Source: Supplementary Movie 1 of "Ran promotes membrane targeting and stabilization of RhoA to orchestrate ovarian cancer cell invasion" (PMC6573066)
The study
The authors use siRNA to deplete Ran, a GTPase best known for nucleocytoplasmic transport, in human epithelial ovarian cancer cell lines, and test whether it affects RhoA and cell migration and invasion.

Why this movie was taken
It is the control of a pair; the companion movie shows cells given Ran siRNA. TOV-112D cells (from a high-grade endometrioid ovarian tumour) were transfected with non-targeting control siRNA and grown on collagen-coated plates at 37 °C and 5% CO2 for a random migration assay. One panel, greyscale transmitted light (phase-contrast appearance), no fluorescent marker described, 20x objective. The methods state images every 5 min over 24 h, starting 48 h after transfection; the file holds about 451 distinct frames, more than this implies, so the exact frame interval is uncertain. No clock or scale bar is visible in the frames supplied.

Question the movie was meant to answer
What are the shape, spreading and movement of control-transfected cells, as a baseline for comparison with Ran-depleted cells?

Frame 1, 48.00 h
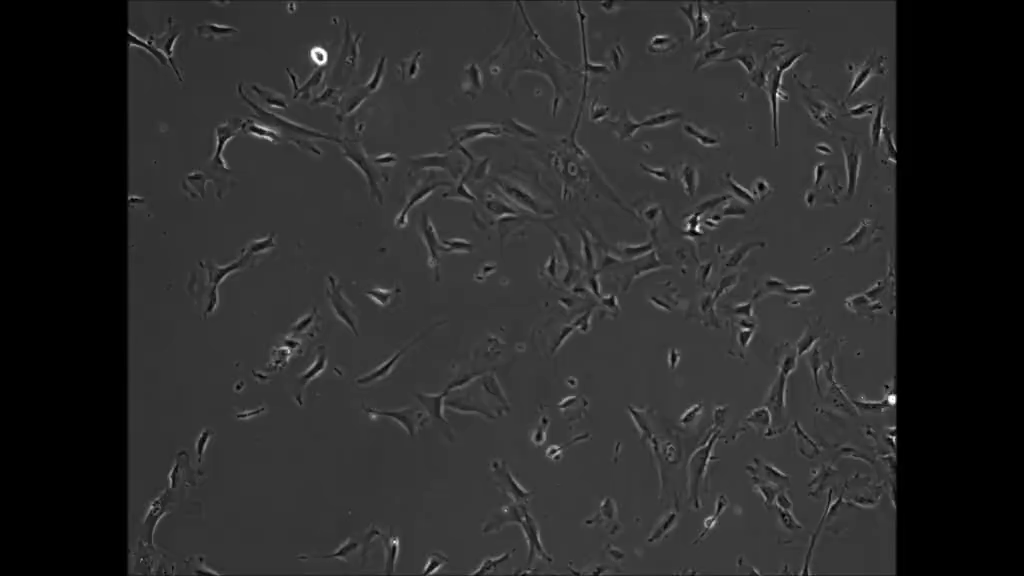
These are TOV-112D ovarian carcinoma cells crawling singly or in loose groups on collagen. In migrating cells generally, integrins grip the matrix, Rac- and Cdc42-driven actin assembly pushes the front forward, and RhoA, through ROCK and myosin II, supplies the contraction that builds adhesion tension and pulls in the rear. Ran is best known for driving nuclear transport; the study asks whether losing it also disturbs RhoA and so motility. Non-targeting siRNA should leave both GTPases intact, so these cells set the baseline.

Two days after transfection, the population is well attached and mostly mesenchymal. Many cells are spindle-shaped or triangular with drawn-out processes, indicating adhesion at separated points and a polarised cytoskeleton, although one frame cannot tell a leading process from a trailing tail. A few cells are far larger and thinly spread, with a visible nucleus, and some extend very long, thin processes, so spreading varies widely even without Ran depletion. Neighbours touch in strands and loose clusters rather than a tight epithelial sheet, leaving plenty of open collagen to enter. The few compact, highly refractile cells have little spread area; they could be rounded for mitosis, poorly attached or dying, and only later frames can separate these.

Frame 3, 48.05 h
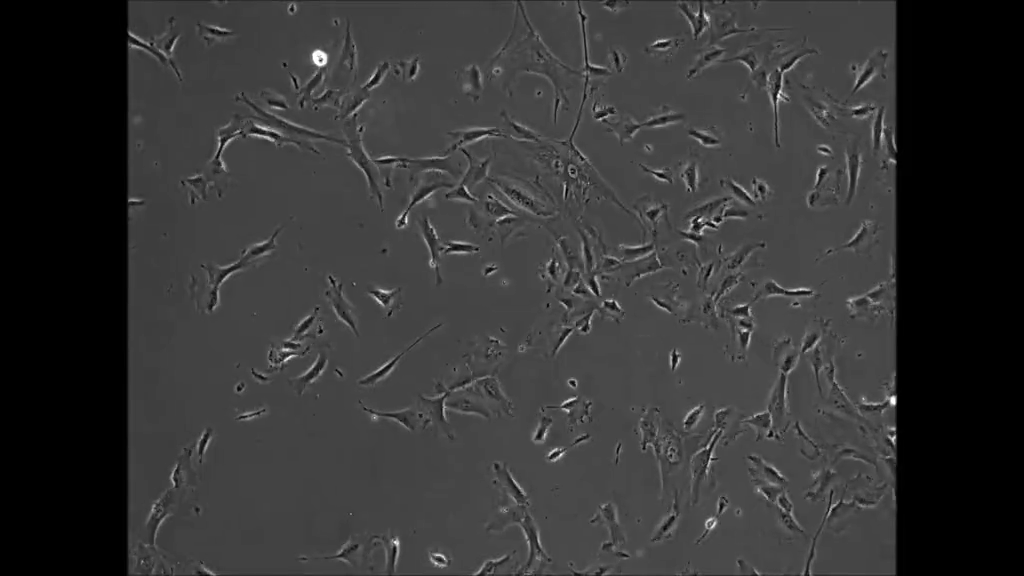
The cells are reshaping their edges faster than they move their bodies: nearly every nucleus and long process stays in place, while several margins change outline. In the lower-right group, one cell now shows a broad, ruffled-looking fan ahead of its body, and a neighbour draws out into a pointed triangle. Near the centre right, a compact cell becomes angular, with several short extensions. Such quick changes probably reflect actin-driven protrusion and local retraction, with little net movement until new adhesions hold and myosin contraction pulls the body along. The first frame is softer, so some fine edge detail may only have become easier to see.

The large, thinly spread cells keep their span, suggesting stable adhesions. The brightest round cell at upper left remains round, so mitosis, poor attachment and death are all still possible. One cell at the lower edge now looks more compact, but its fate is equally unclear.

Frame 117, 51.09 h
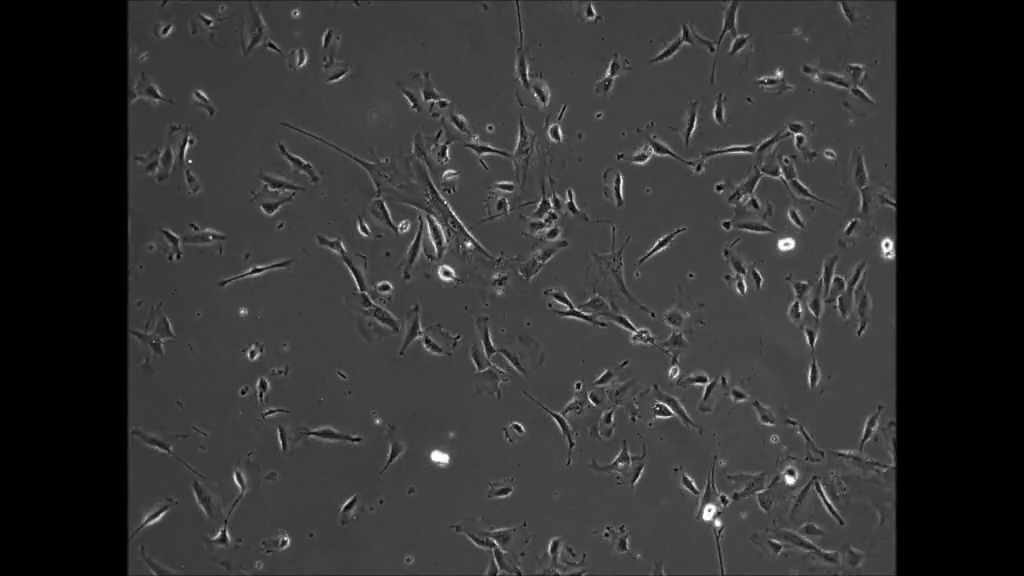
The population has moved from reshaping edges to real displacement: over about three hours, these cells migrate, trade neighbours and disperse. The central cluster loosens, leaving open collagen, and some of its cells briefly line up end to end before that chain shortens. This fits weak, reversible cell–cell contacts and repeated cycles of protrusion, adhesion, contraction and rear release, which probably draw on intact RhoA–myosin activity, though no activity is measured here.

The giant central cell shows two separate nuclei from about 48.5 h, so it is probably binucleate. It also travels, pulling a long process out behind its body by 49.6 h and giving it up by about 50.5 h, so its adhesions hold for an hour or so rather than indefinitely. The move brings it against a second large, thin cell, which owns the long tail lying beside it at 51.09 h.

Highly refractile round cells become more frequent, then fewer. The upper-left one pinches in two by 48.16 h, has three lobes by 48.21 h and then partly flattens, which looks like cytokinesis, perhaps tripolar. One at lower left is a sphere at 49.87 h, a doublet at 50.40 h and flat by 50.72 h. Many are therefore probably dividing, though some could still be detached or dying.

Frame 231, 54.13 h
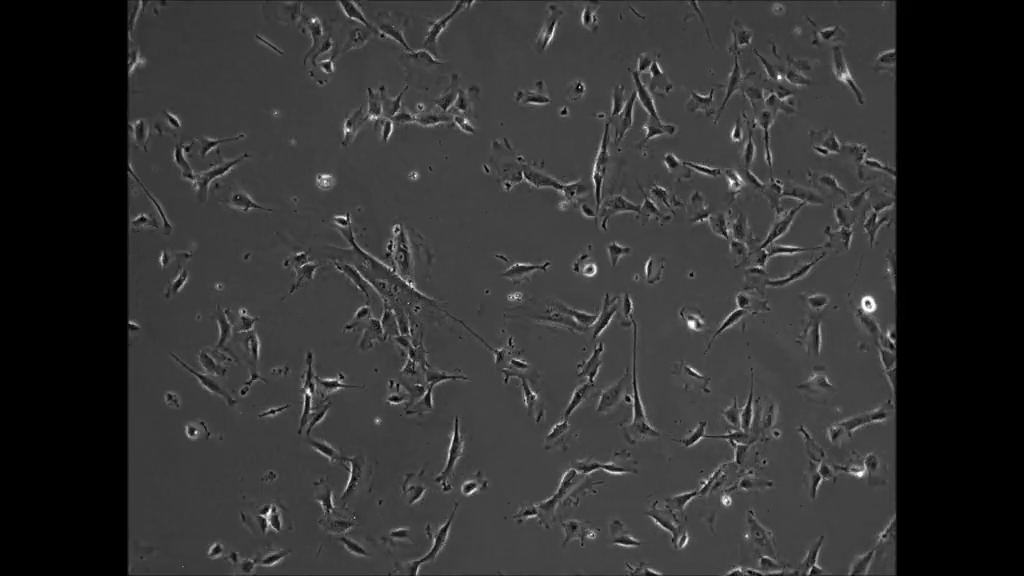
The control cells keep migrating without settling, and their polarity and contacts are rebuilt within about an hour. Toward the lower right, a branched cluster holds one long, straight arm for about an hour, then reorganises. Nearby, what is probably one cell moves its body away from a long, thin tail that stays almost in place, ending with a broad fan opposite the tail. This suggests protrusion outpacing rear release, a step that in monocytes, for example, depends on Rho (PMC4848558).

The neighbouring large cell takes its long tail away and leaves, while the giant cell broadens, narrows into a diagonal spindle and ends with a long process of its own, smaller cells gathering along its flank. From about 52.8 h a second thinly spread cell emerges beside it, apparently with two nuclei of its own, so the two overlapped for a time and the giant cell's identity before then is uncertain.

Refractile round cells rise, then drop to very few, supporting transient, probably often mitotic, rounding. One enters at the right edge already round by about 52.5 h and never flattens; it has outlasted the half hour or so that rounding usually takes here, so prolonged mitosis, poor attachment or death are all possible.

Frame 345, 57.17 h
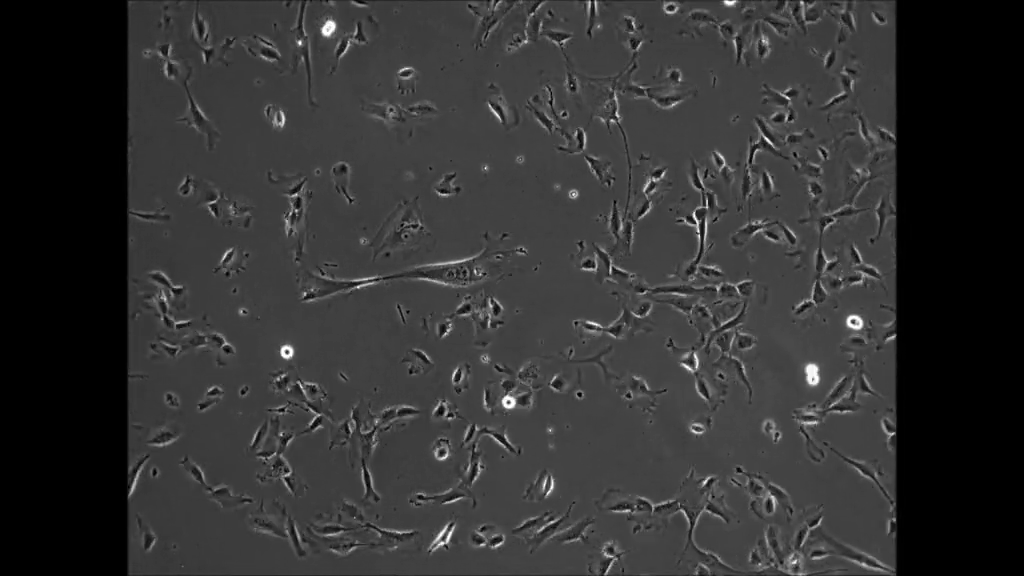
The giant cell repolarises and reshapes over about two hours, its slowest and clearest change. It first swaps its diagonal axis and long process for a broad, flat spread, then narrows into a front fan, holding at least two nuclei in a row, trailed by a stretched tail. In the last half hour its overall length shortens, leaving a narrow neck between the fan and a wide, anchored rear foot. Probably the rear adhesions resist while myosin-driven contraction draws the ends together; whether this is crawling or the start of a more general rounding cannot yet be told, and full rear release has not occurred. The thin neighbour is now clearly separate and also has two nuclei, and the smaller cells along the flank have left.

On the crowded right side, cells form a chain, pack together, then loosen into branched strands, so contacts remain reversible.

A flanked doublet at about 55.15 h looks like late cytokinesis. By contrast, the round cell near the right edge stays round throughout, now for almost five nominal hours, far longer than most rounding here, so poor attachment, arrest or death is likelier than ordinary mitosis.

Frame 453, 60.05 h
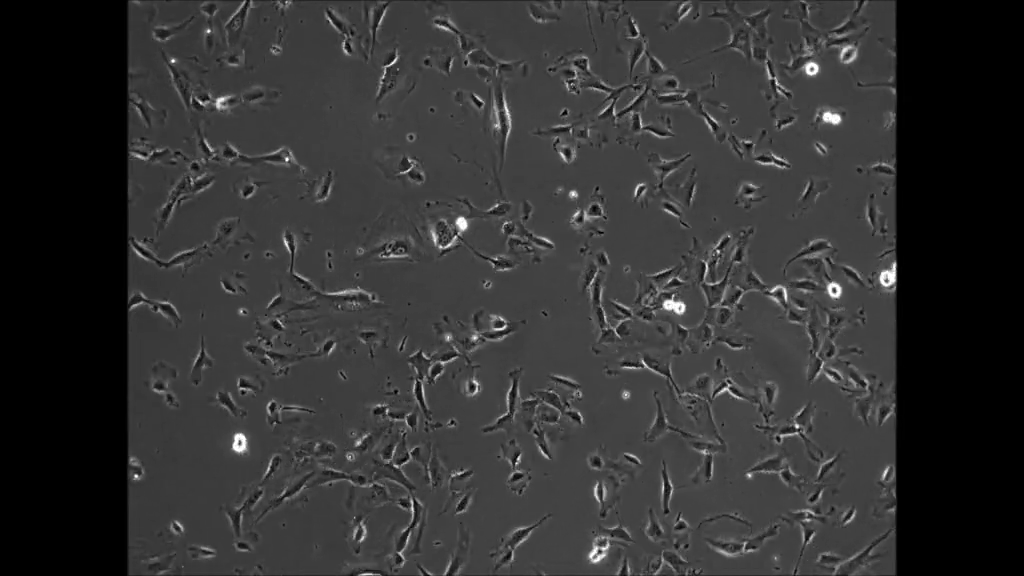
The giant cell leaves migration and appears to divide. By 57.60 h its fan has collapsed into a thick, refractile body, and it is a sphere from about 57.9 to 58.24 h. In other cells such rounding uses Ect2-driven RhoA activation and a stiff actomyosin cortex, and RhoA then drives the cytokinetic ring (PMC3763371). The wide tail does not follow: it stays on the collagen, joined to the sphere by one thin thread, and flattens again while the body is still round. Persistent fibres of this kind guide daughters back onto the mother's footprint in other cells (PMC7614879).

At 58.29 h the sphere breaks into about three lobes, seems to hold two by 58.40 h, and is one bright body again by 58.56 h. Because the cell entered with at least two nuclei, multipolar cleavage with partial furrow regression is my best guess. From about 58.7 h it re-spreads along the old tail, and at 59.89 h the material parts into two large, flat cells, one beside the thin neighbour. Chromosomes are unresolved, so division is inferred; the active re-spreading argues against death.

Around it, small cells fill the vacated collagen, and right-side strands gather into a denser, still porous cluster. The round cell near the right edge persists but drifts, favouring weak attachment.

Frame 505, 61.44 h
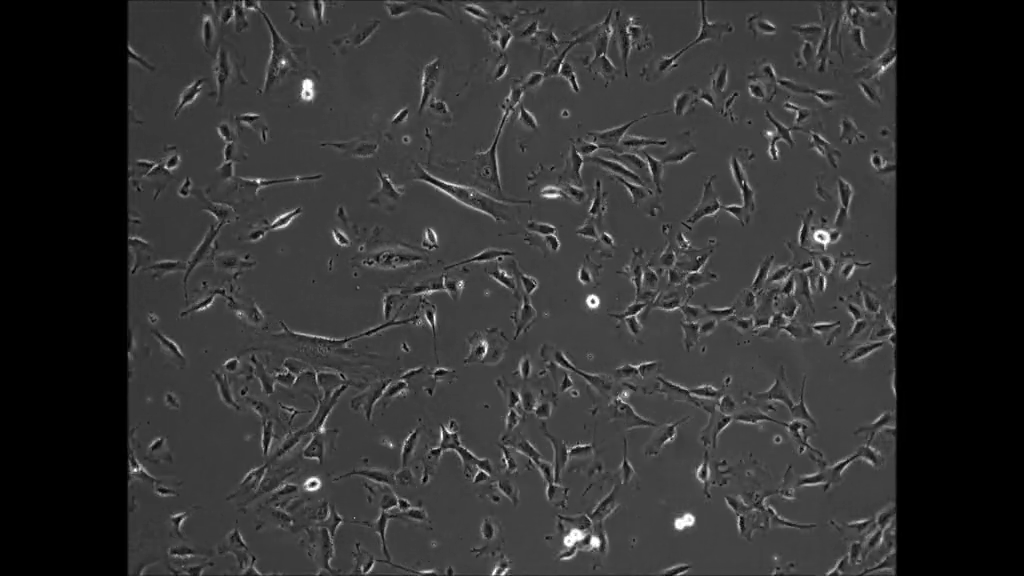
The two large cells produced in the centre are repolarising and resuming migration. The probable daughter beside the thin neighbour narrows by 60.29 h, then lengthens into a large diagonal spindle by 60.75 h, clear of that neighbour, which stays almost in place. Nearby, a vertical spindle moves its body toward it while a long tail stays anchored among other cells, again as if rear release lags protrusion. The other probable daughter, to the lower left and still giant, develops smooth, concave edges from 60.9 h and pulls out a long arm. Such edges usually mean contractile actin under tension between adhesions, plausibly RhoA–myosin dependent, though not measured here. Its nuclear region is a broad patch of many small specks rather than the two distinct nuclei seen before rounding, which would fit lobed or fragmented nuclei after an abnormal mitosis.

On the right, one round cell becomes a tight doublet by 60.37 h, and flatter cells occupy the site by 60.75 h; another doublet spreads into separate cells by 60.51 h. This strengthens the case for division. By contrast, the round cell near the right edge drifts inward without flattening, favouring weak attachment, arrest or death. Surrounding strands gather into a denser but still open band.

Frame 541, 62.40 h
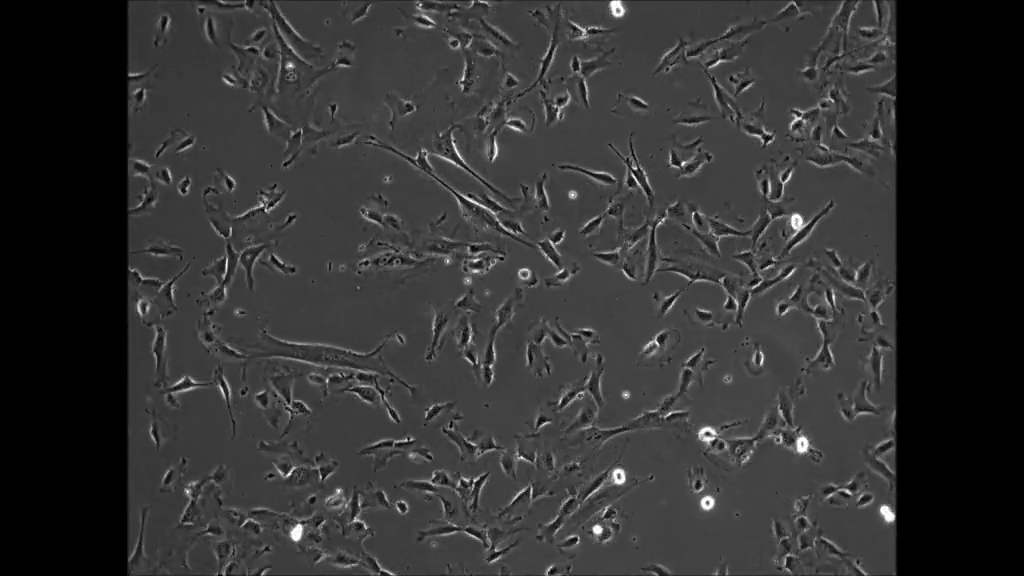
The cells are dispersing again on the right: the dense band loosens into branched strands by 62.08 h, and the chain below it separates into shorter pieces from about 61.92 h. Contacts evidently yield to the pull of neighbours crawling apart, as expected of weak mesenchymal-type junctions.

Within this group, one round cell becomes a doublet by 61.60 h, with flatter cells at its site by 61.76 h. Another rounds, becomes irregular, and is replaced by spread cells by 62.24 h. Both probably divide, but such fast re-spreading suggests the nominal clock understates real time. The persistent round cell still does not flatten.

In the centre, the vertical spindle loses its long tail by about 61.92 h, broadens, then elongates beside the diagonal spindle, so rear release does eventually follow. The giant cell draws in its long arm from about 62.08 h but keeps its concave upper edge, suggesting that one adhesion failed while contractile tension persisted, plausibly through RhoA–myosin.

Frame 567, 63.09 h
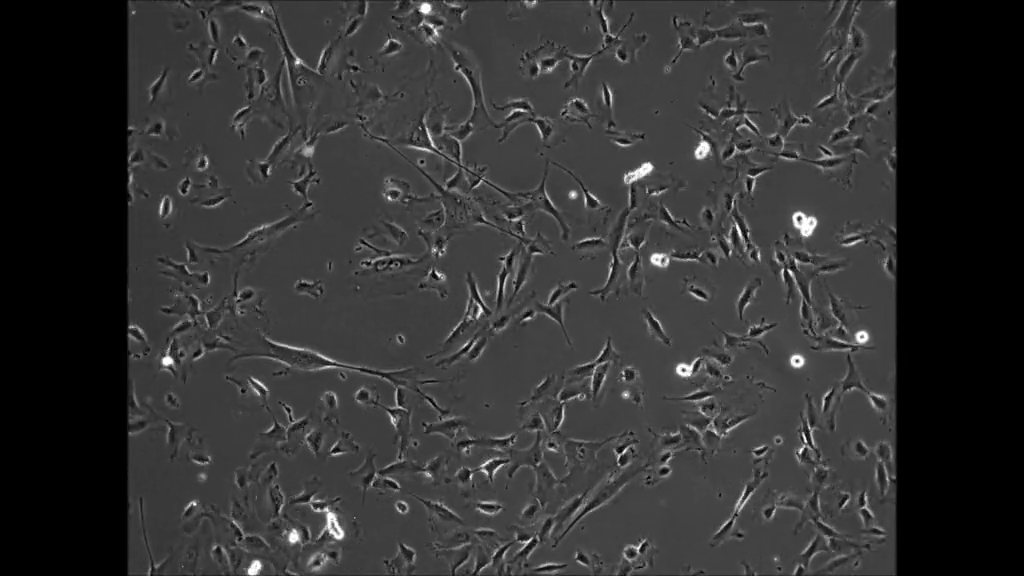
Division now dominates: in the lower right, at least three round cells pass through the same sequence, from sphere to tight doublet to irregular body to flat cells, between 62.40 and about 62.88 h. Their order and rapid re-spreading make mitosis much likelier than detachment, and suggest cytokinesis, which needs RhoA, works in these controls, though no furrow is resolved. Other cells have since rounded, and two have become doublets by 62.99–63.09 h.

The long-lived round cell on the right gains a companion rather than dividing. A spindle cell lying against it at 62.72 h rounds up by about 62.83 h and pinches into two by 63.04 h, so the three-lobed group is one persistent sphere plus a neighbour's two probable daughters. A cell that stays round while the one touching it divides fits mitotic arrest, weak attachment or death better than slow normal mitosis.

The giant cell loses its concave edge and narrows into a spindle, keeping a long process toward smaller cells, so its tension is probably redirected along one axis. Small central cells align into a loose parallel bundle.

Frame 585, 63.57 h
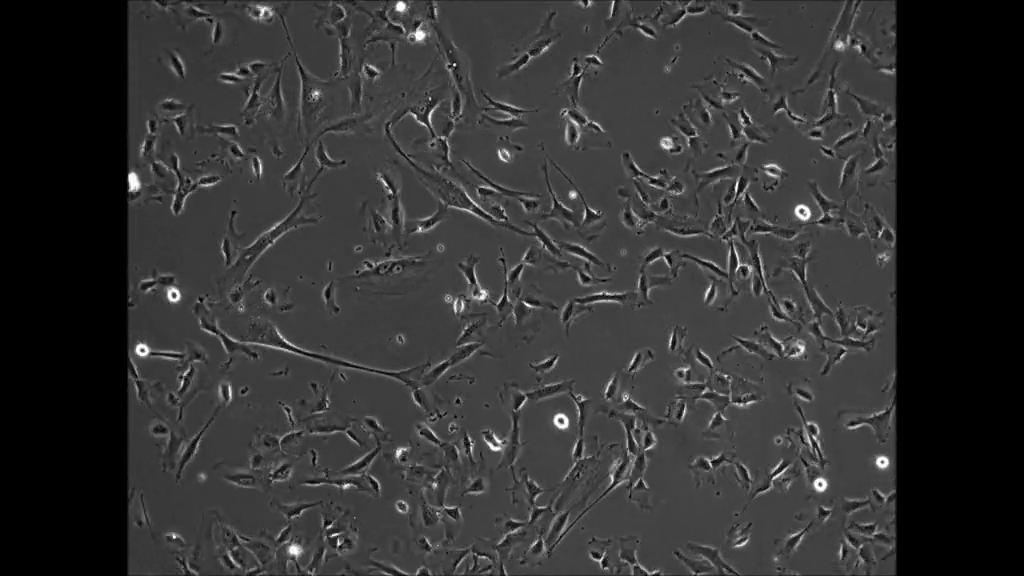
The cells are finishing one group of divisions while others begin, and they crawl apart between rounds. Toward the right, an elongated doublet re-spreads by 63.33 h. Just below, a tight pair flattens but stays in contact until about 63.49 h. Two round cells nearby become a doublet and an elongated body by 63.33 h, then flatter cells by 63.57 h. One cell in the central bundle follows a similar course while its neighbours scatter into short chains. Rounding, separation and prompt re-adhesion again suggest working cytokinesis.

In the three-lobed group, the neighbour's two daughters flatten by about 63.4 h and crawl off, while the long-lived cell remains a single sphere; arrest, weak attachment or death still fit.

Another cell, encircled by spindles at lower centre, passes from oval to spherical from 63.41 h, probably entering mitosis. The giant cell moves its body away from its anchored end, thinning the process between them; protrusion and traction again appear to outpace rear release.

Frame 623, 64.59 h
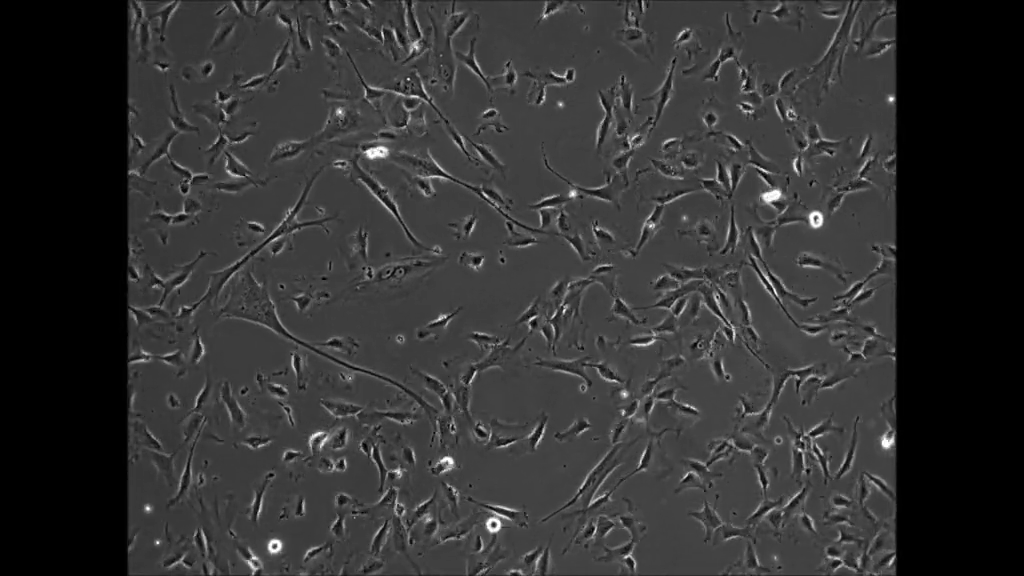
The cells complete the divisions begun earlier while continuing to migrate. The encircled cell at lower centre becomes a tight doublet by 63.73 h, then irregular by 63.92 h, and flat cells occupy its site by 64.08 h, supporting mitosis. Cells near the left and lower right edges show similar sequences. By 64.59 h a second group has rounded and formed doublets, one beside the central spindles and one next to the long-lived round cell, which itself stays single; that favours arrest, weak attachment or death.

On the right, what is probably one spindle stretches toward a gathering cluster, its body advancing until 64.24 h before its thin tail shortens, again suggesting delayed myosin-assisted rear release.

The giant cell spreads into a triangular fan while its far end also shifts outward, so that end is not a fixed anchor. Its thin neighbour barely moves. It holds two clear nuclei that have kept close together for many hours, so it is probably one binucleate cell, perhaps from an earlier failed cytokinesis or a fusion.

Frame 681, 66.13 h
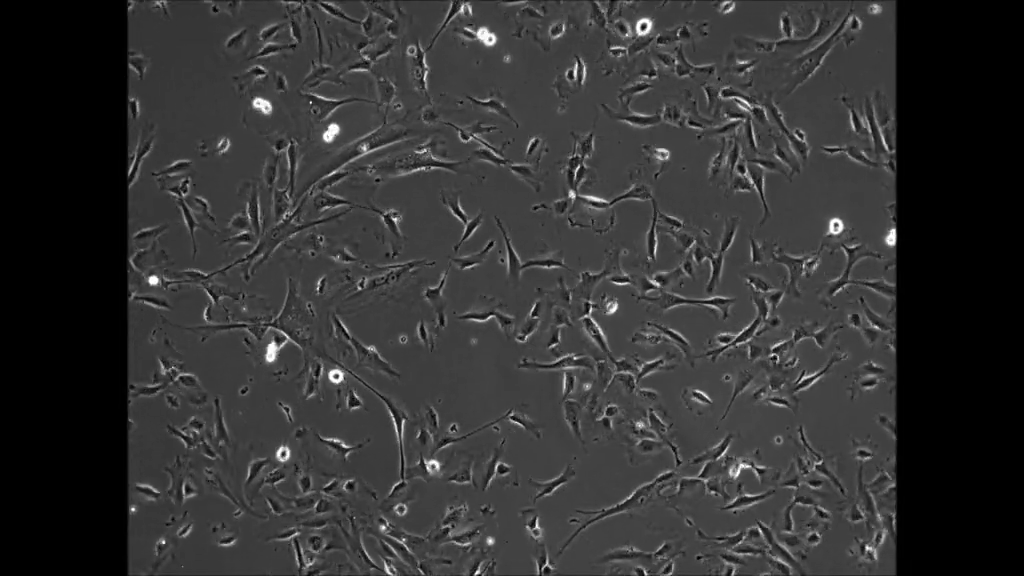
The giant cell reverses its direction of travel. From about 65.1 h its nucleus-bearing body moves back toward the long process, and by 66.13 h its former front is drawn into a thin arm left behind it. The body shift does not by itself show that the long process has become a new front: the body may simply be hauled between two sets of adhesions by myosin contraction. The process also bends near its far end, probably as adhesions there are remade, though a small cell overlying the tip could add to this.

The large spindles above gather into a curved, aligned bundle from about 65.4 h, probably by contact guidance. The thin neighbour stays put with its two nuclei together, strengthening the binucleate reading.

Division continues: two spheres near the giant cell's tip at 65.09 h are doublets by 65.36 h and largely re-spread by 65.87 h. New doublets follow, including one against the giant cell. The long-lived round cell still neither flattens nor divides.

